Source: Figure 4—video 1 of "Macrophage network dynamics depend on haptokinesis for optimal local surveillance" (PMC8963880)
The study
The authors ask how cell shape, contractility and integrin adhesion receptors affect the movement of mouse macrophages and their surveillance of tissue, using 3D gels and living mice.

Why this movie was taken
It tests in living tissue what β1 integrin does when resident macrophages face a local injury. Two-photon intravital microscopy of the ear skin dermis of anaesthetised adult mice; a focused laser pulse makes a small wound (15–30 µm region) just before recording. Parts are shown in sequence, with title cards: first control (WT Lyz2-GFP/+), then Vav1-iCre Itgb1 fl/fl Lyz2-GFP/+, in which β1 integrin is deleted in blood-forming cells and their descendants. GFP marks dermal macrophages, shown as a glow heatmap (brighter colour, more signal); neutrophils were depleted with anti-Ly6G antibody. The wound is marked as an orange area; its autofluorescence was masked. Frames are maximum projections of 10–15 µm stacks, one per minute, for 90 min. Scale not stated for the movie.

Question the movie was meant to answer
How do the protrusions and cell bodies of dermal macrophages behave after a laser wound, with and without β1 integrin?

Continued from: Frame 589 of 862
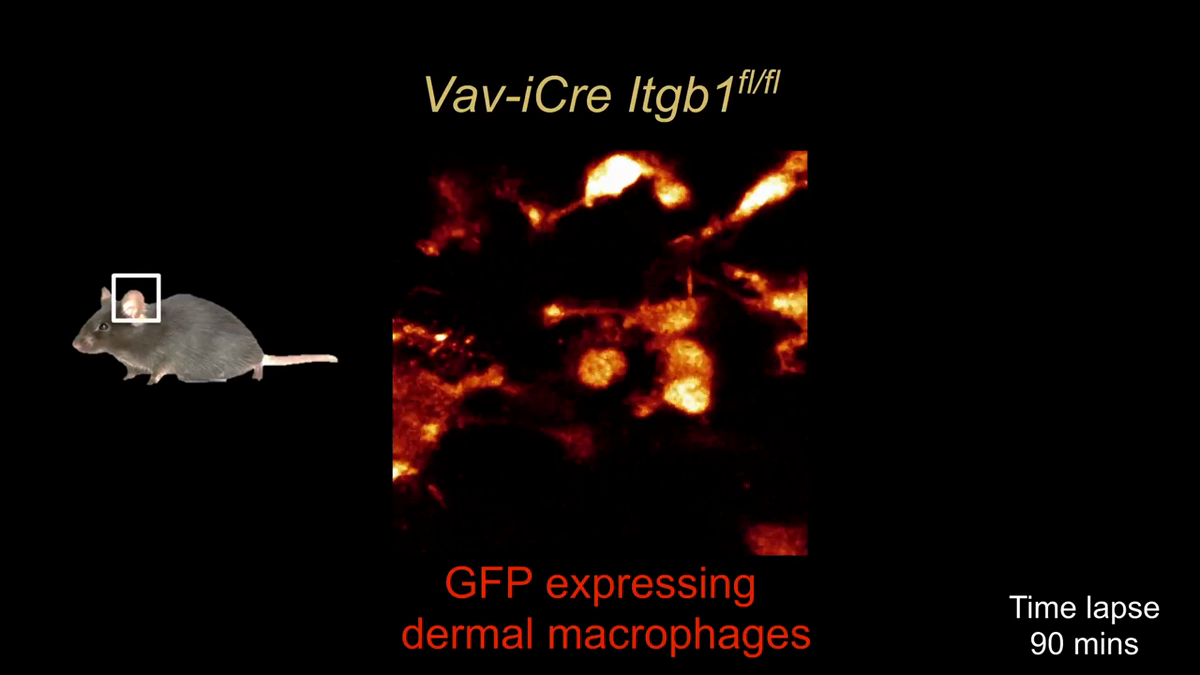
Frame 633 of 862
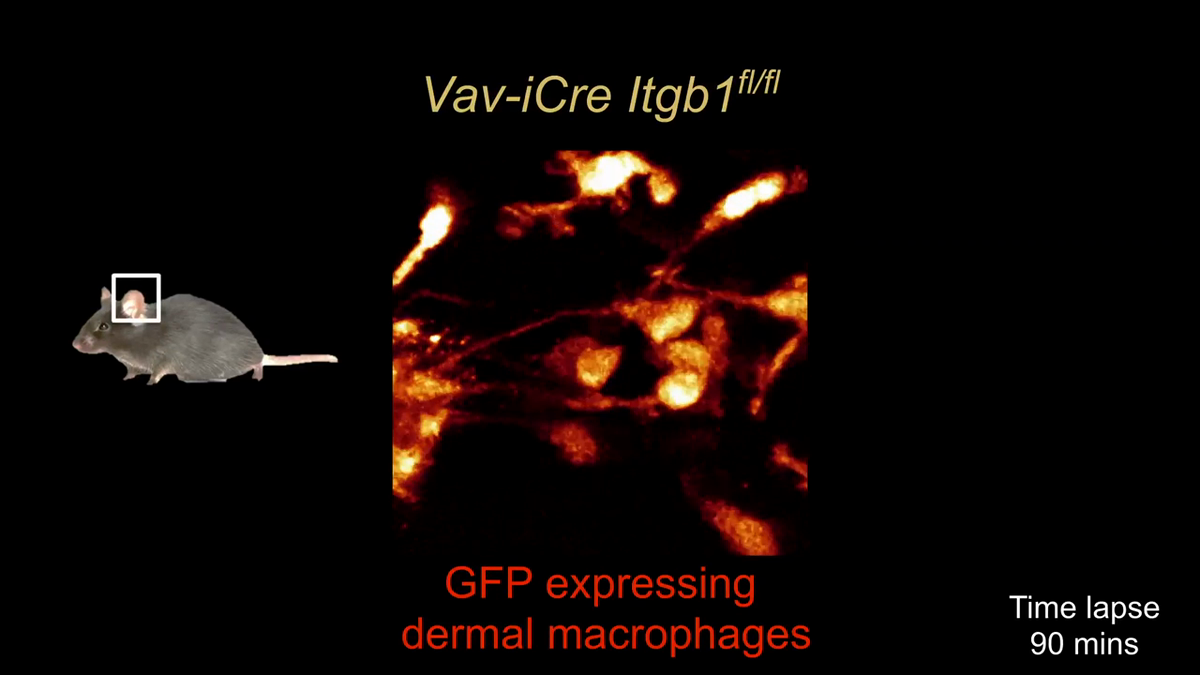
The β1-deficient macrophages now respond strongly by reaching, so β1 integrin is not needed to build or hold a long, directed arm. The dimmer cell's bulb-tipped process crosses the gap within the first third of the interval and joins the GFP-rich margin, then thins and straightens as if under tension while its body stays put. The bulb was probably an actin-rich front, and other integrins or wedging between collagen fibres could supply the grip. The lower blocky cell follows, its short, lobed front drawing out late into a thin woundward process.

Attraction again varies. The brightest cell shortens its long process, then branches it without committing. A bright cell at the field edge above the wound first spreads, then its body gathers into a compact club farther from the margin, leaving a thick process behind, probably by actomyosin contraction.

A cell entering from the far lower edge slides its body slightly woundward, so both modes continue.

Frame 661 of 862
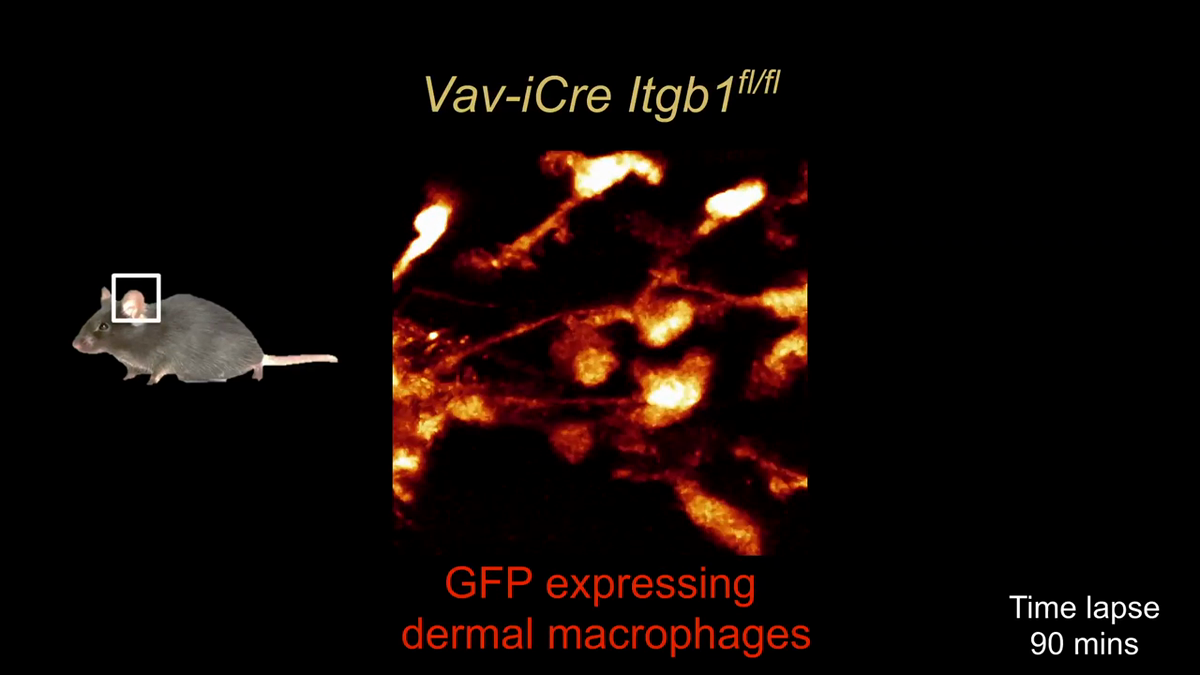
The β1-deficient macrophages keep recruiting by both modes, and one that had hesitated now commits. The brightest cell turns its forked, ragged-tipped process woundward and lengthens it steadily while its body stays put, so its earlier branching was probably exploratory, with actin growth later biased toward one front.

Another body joins the wound. Dim material gathers beside the lower blocky cell's arm, then a rounded body brightens steadily at the wound margin over about 8 min, probably a cell sliding in and rising into the imaged depth. A bright spindle lies along the arm between these steps, but for a single minute only. It may be the same cell passing through focus or a fast cell crossing the field, perhaps a residual neutrophil or monocyte, so it is weak evidence that bodies travel along arms.

The upper spindle cell draws in its tail and advances slightly as a compact body, consistent with rear contraction. The lower-edge cell also moves inward behind thin, forking processes.

The established arms stay thin and straight. The blocky cell draws together with the lobe above it, now clear of the upper cell, while the rounded neighbour remains unresponsive.

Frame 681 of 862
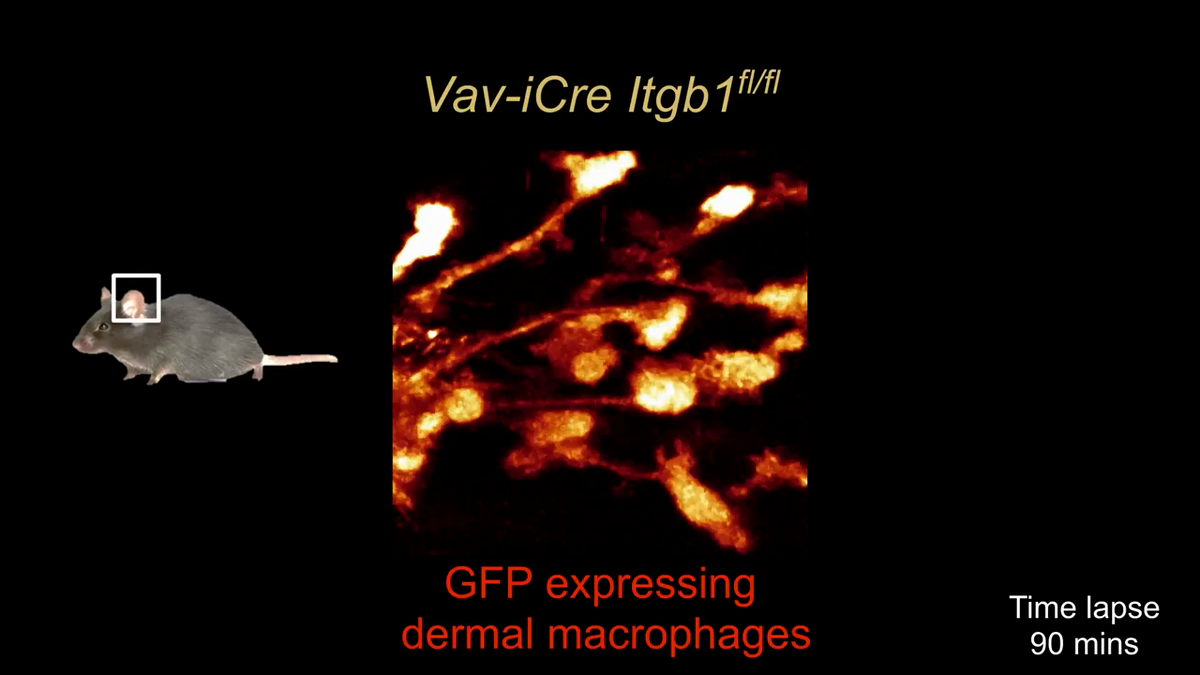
The β1-deficient macrophages keep reaching and translocating at the same time. The brightest cell completes its commitment: its forked front becomes one arm that lengthens steadily to the wound side of the field, while the side branch shrinks and the body draws in its far lobe. Actin growth is probably being concentrated in one front while contraction clears the rest, much as in wild type.

Whole-body movement comes from farther away. A compact cell enters from the edge opposite the wound and slides up behind the blocky cell, which absorbs its upper lobe and becomes smoothly oval, probably through cortical tension. Below it, dim material spreads, then gathers into a brighter body joined by a thread to the lower-edge cell; this is either another arriving cell or that cell's swollen front.

At the margin the earlier arrival rounds up. A very bright, elongated cell appears there briefly and is gone, too fast for its neighbours' pace, so perhaps a residual neutrophil or monocyte.

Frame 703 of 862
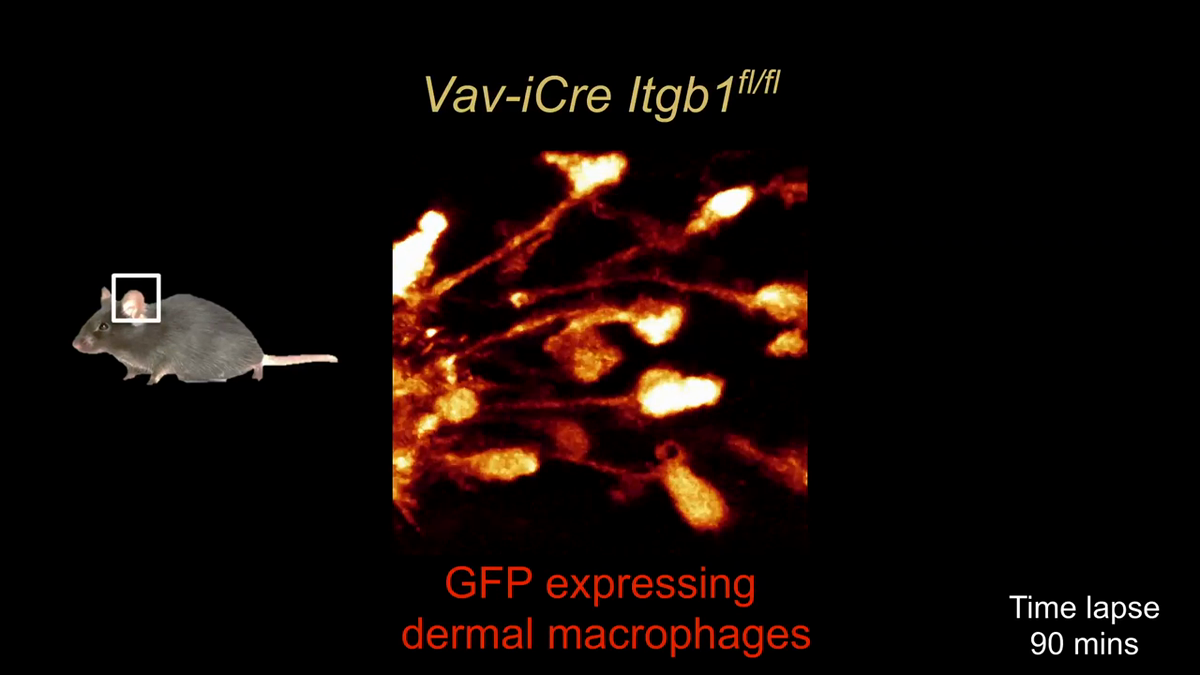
The β1-deficient macrophages keep both modes going, and the clearest event is a fast whole-body move. The dim material below the blocky cell resolves into two parts: a rounded body puts out a ragged woundward front, slides past the dimmer lobe and becomes a smooth, elongated cell near the margin, while the lobe stays on the lower-edge cell's thread. This settles the earlier doubt in favour of a separate arriving cell, probably driven by actin flow at the front and contraction behind.

Reaching continues more steadily. A cell at the far edge lengthens a thin arm woundward and ends it in a small bulb, with its body nearly still. The lower-edge cell shortens its tail and ends with a ring-like front, perhaps a macropinocytic cup or a curled process.

The compact cell closes on the blocky cell until they look like one bright mass; contact or overlap in the projection is more likely than fusion.

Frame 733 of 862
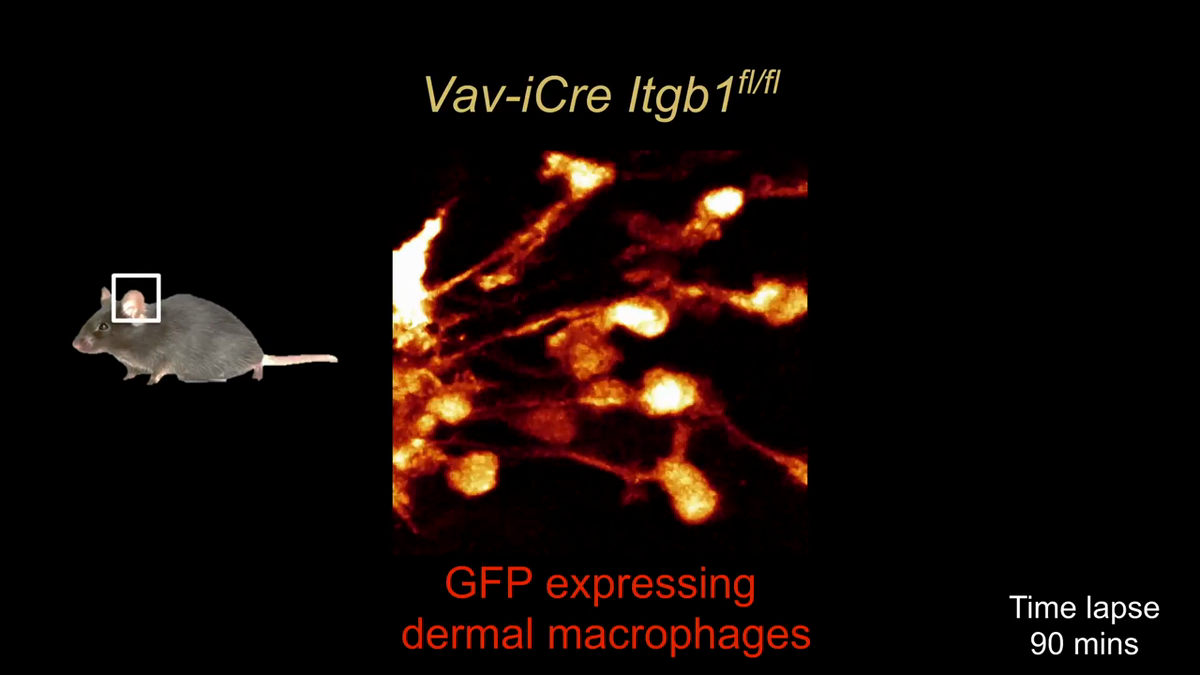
The β1-deficient macrophages are now pulling in as well as reaching, so directed arms without this integrin are not all stable. The far-edge cell briefly extends its thin arm further, then loses the distal half quickly while its body stays put. Retraction is likely, perhaps because the tip never anchored, though drift out of the imaged depth could also hide it. By contrast, the uppermost cell keeps its arm at the margin and grows a ragged side branch beside it, which ends in a small, bright tip. The mid-field cell, whose arm reached the wound early, now starts to slide its body woundward behind it, so a cell can reach first and translocate later.

The bright mass at the blocky cell first rounds up, then a separate swelling emerges along its woundward arm. This favours two touching cells, one now sliding forward, over fusion, although cytoplasm moving into the arm would look similar. A new thin process reaches this cell from the opposite edge.

At the margin, the recent arrival rounds up, while the club-shaped cell shifts its bulk woundward and leaves a tapering tail, probably by rear contraction. The lower-edge cell's ring was transient; it puts out two new side branches, and one reaches the blocky cell.

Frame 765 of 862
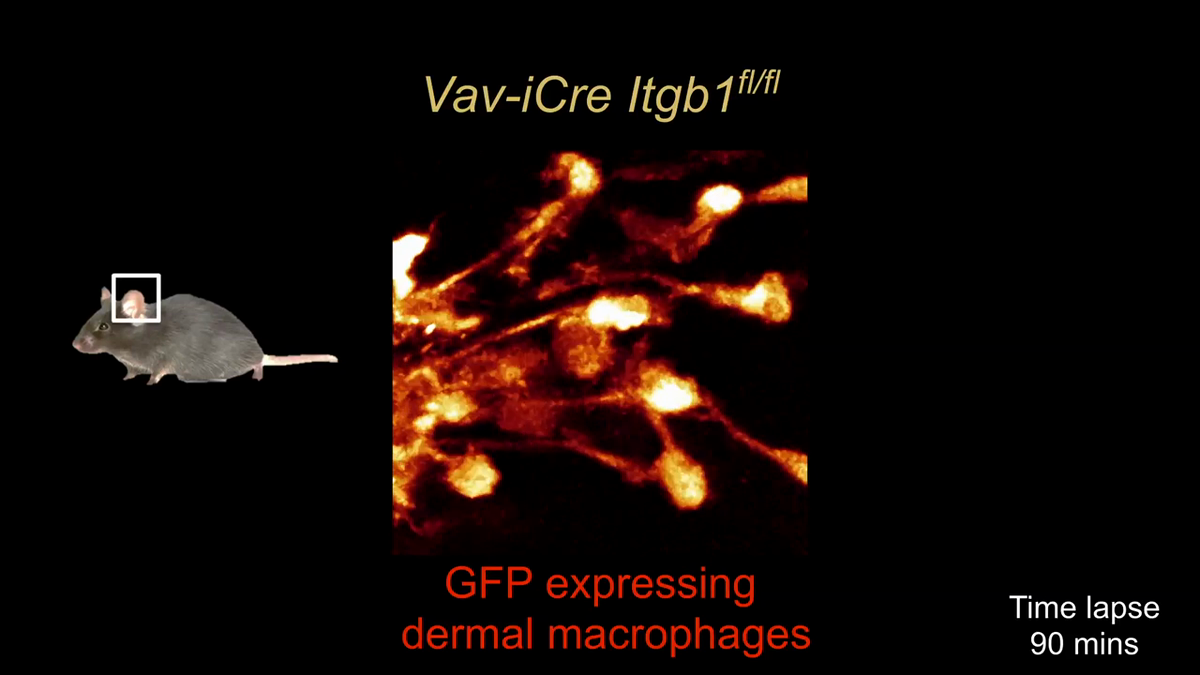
The β1-deficient macrophages are now mostly concentrating on established arms, and a failed reach proves repairable. The far-edge cell regrows the arm it lost, sending a thin, wavering process back across the gap while its body stays nearly in place. It therefore still senses direction, and the earlier loss was probably a normal protrusion–retraction cycle.

Pruning accompanies this: the uppermost cell's bright-tipped side branch shrinks to a dot and disappears. The lower-edge cell withdraws one of its new branches but keeps its long arm and the branch that touches the blocky cell. The mid-field cell's body, now very bright, continues to slide woundward behind its arm and then slows, probably by rear contraction against a front that still holds.

The swelling on the blocky cell's arm flattens and vanishes without becoming a separate body, which weakens the earlier idea of a second cell sliding forward. Dim GFP material then spreads between the rounded neighbour and the margin, perhaps that cell flattening, or another rising into the imaged depth. The club-shaped cell pulls in its tail as ragged GFP-positive extensions appear beneath it, consistent with continued cloaking.

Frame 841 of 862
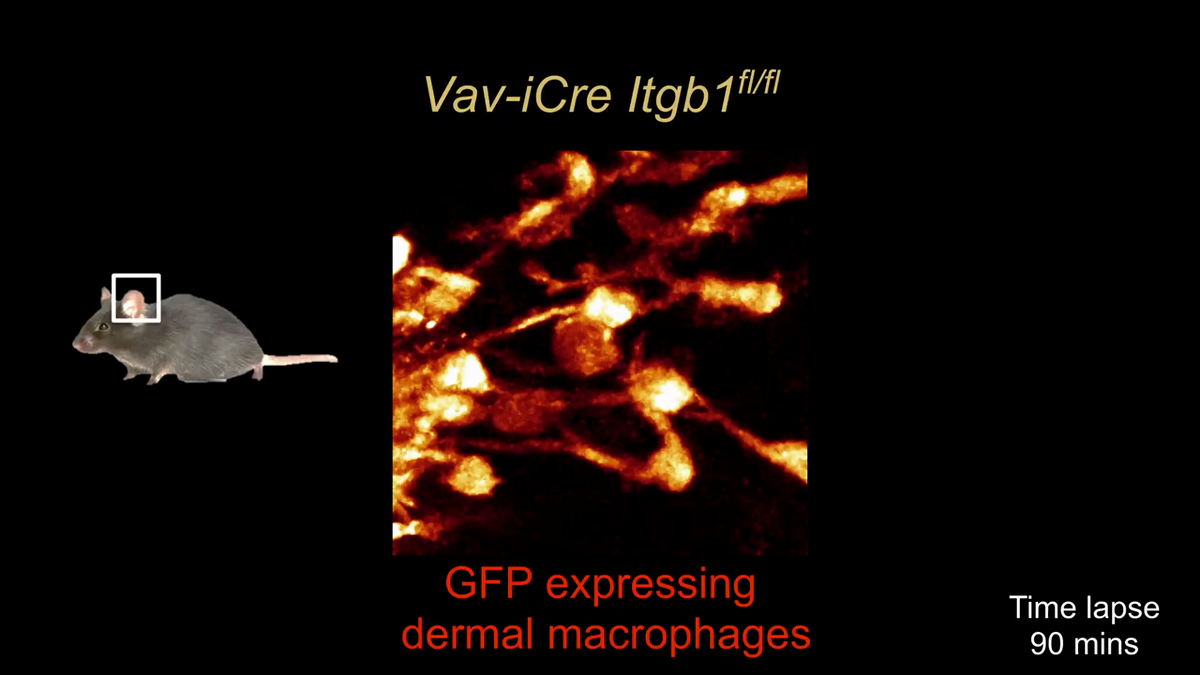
The β1-deficient macrophages end their response with one more body at the wound and several arms still directed there. The dim material beside the rounded neighbour disappears as a bright, compact cell forms at the margin within a few minutes, while the neighbour stays whole. This favours another cell gathering itself by cortical contraction over the neighbour flattening, although a rise into the imaged depth could contribute.

The blocky cell spreads a dimmer lobe and short spikes around its bright core, and the lower-edge cell shifts its bulk toward it as the branch between them thickens into a bridge. The far-edge cell draws out its body behind its arm, which forks and stops short. The uppermost cell shifts GFP-filled cytoplasm into its arm, which fades beyond the swelling. The club-shaped cell shrinks from view as the extensions beneath it become a folded sheet, consistent with cloaking. GFP signal at the margin is still rising when motion stops.

The later complete stillness is a held last image, not a plateau. In these single fields, losing β1 does not abolish damage sensing or directed arms, but more bodies reach the margin than in wild type.

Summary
Resident dermal macrophages sense local damage, probably through ATP-like signals, and direct actin growth toward it. Each section covers 90 min at one image per minute (three video frames each), between held first and last images, so there is no visible lag before the response.

In wild type (moving frames 141–411), branched cells respond within minutes. The mid-field cell's processes reach the margin by about 10 min while its body stays put (frame 197). By frame 303 (54 min) the brightest pair has sent out long arms and another cell is sliding its body woundward; it arrives by frame 411. GFP cover at the margin is largely in place by about 55 min and then changes little.

β1-deficient macrophages (moving frames about 533–803) start as mostly compact bodies with few processes (frame 481). Within 15 min one crosses to the margin as a whole body, while others lengthen thin arms (frame 589). Reaching, retraction and further body arrivals continue through frames 633–765. By the end several rounded bodies lie at the wound, arms still point there, and GFP at the margin is still rising. Matrix confinement or other integrins probably provide the remaining grip.

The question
The movie answers this partly. Wild-type macrophages respond mainly by extending protrusions, with most bodies staying behind and occasional translocation (frames 197–411). β1-deficient macrophages start rounder (frame 481), yet still extend directed arms (frames 633, 681) and move whole bodies to the margin (frames 589, 703, 841). One mutant cell first reaches and only later slides its body after its arm (frames 733–765). β1 integrin is therefore not essential for sensing damage, protruding or chemotaxis, but its loss probably weakens anchorage and favours rounded, ameboid-like movement. More bodies reached the mutant margin, but with one field per genotype, no scale, wounds cut by the field edge, unknown differences in cell density and depth, and possible residual wound autofluorescence, the movie cannot establish differences in speed, recruitment or arm length.

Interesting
1. β1-deficient cells hold long, straight arms and one regrows a lost arm (frames 633–765). Other integrins, or wedging between fibres, may supply grip. I am confident of the arms, unsure of the mechanism. Test: block αv and β2 integrins or delete talin, with collagen imaged by second-harmonic signal and arms cut by laser to measure recoil.

2. Neighbouring cells respond differently: the mutant's rounded cell stays put beside responders (frames 481–841), and a wild-type body withdraws from the wound (frame 411). Receptor levels, cell identity or crowding could differ. I am fairly sure of the variation, but depth shifts may mislead. Test: calcium reporters during wounding, with P2Y12 and subset markers stained in the same cells afterwards.

3. One wild-type cell's process appears to run along a neighbour's body and strands to the wound (frames 237–265), suggesting shared matrix tracks or arms that guide later ones. A mutant spindle along another cell's arm (frame 651) hints at the same for bodies, but it and two other very bright mutant cells (frames 669 and 705) last only one minute each and may be fast cells passing through. I am unsure, because projection overlap could look the same. Test: mosaic two-colour labelling with faster, deeper stacks, collagen imaging and a neutrophil/monocyte marker.

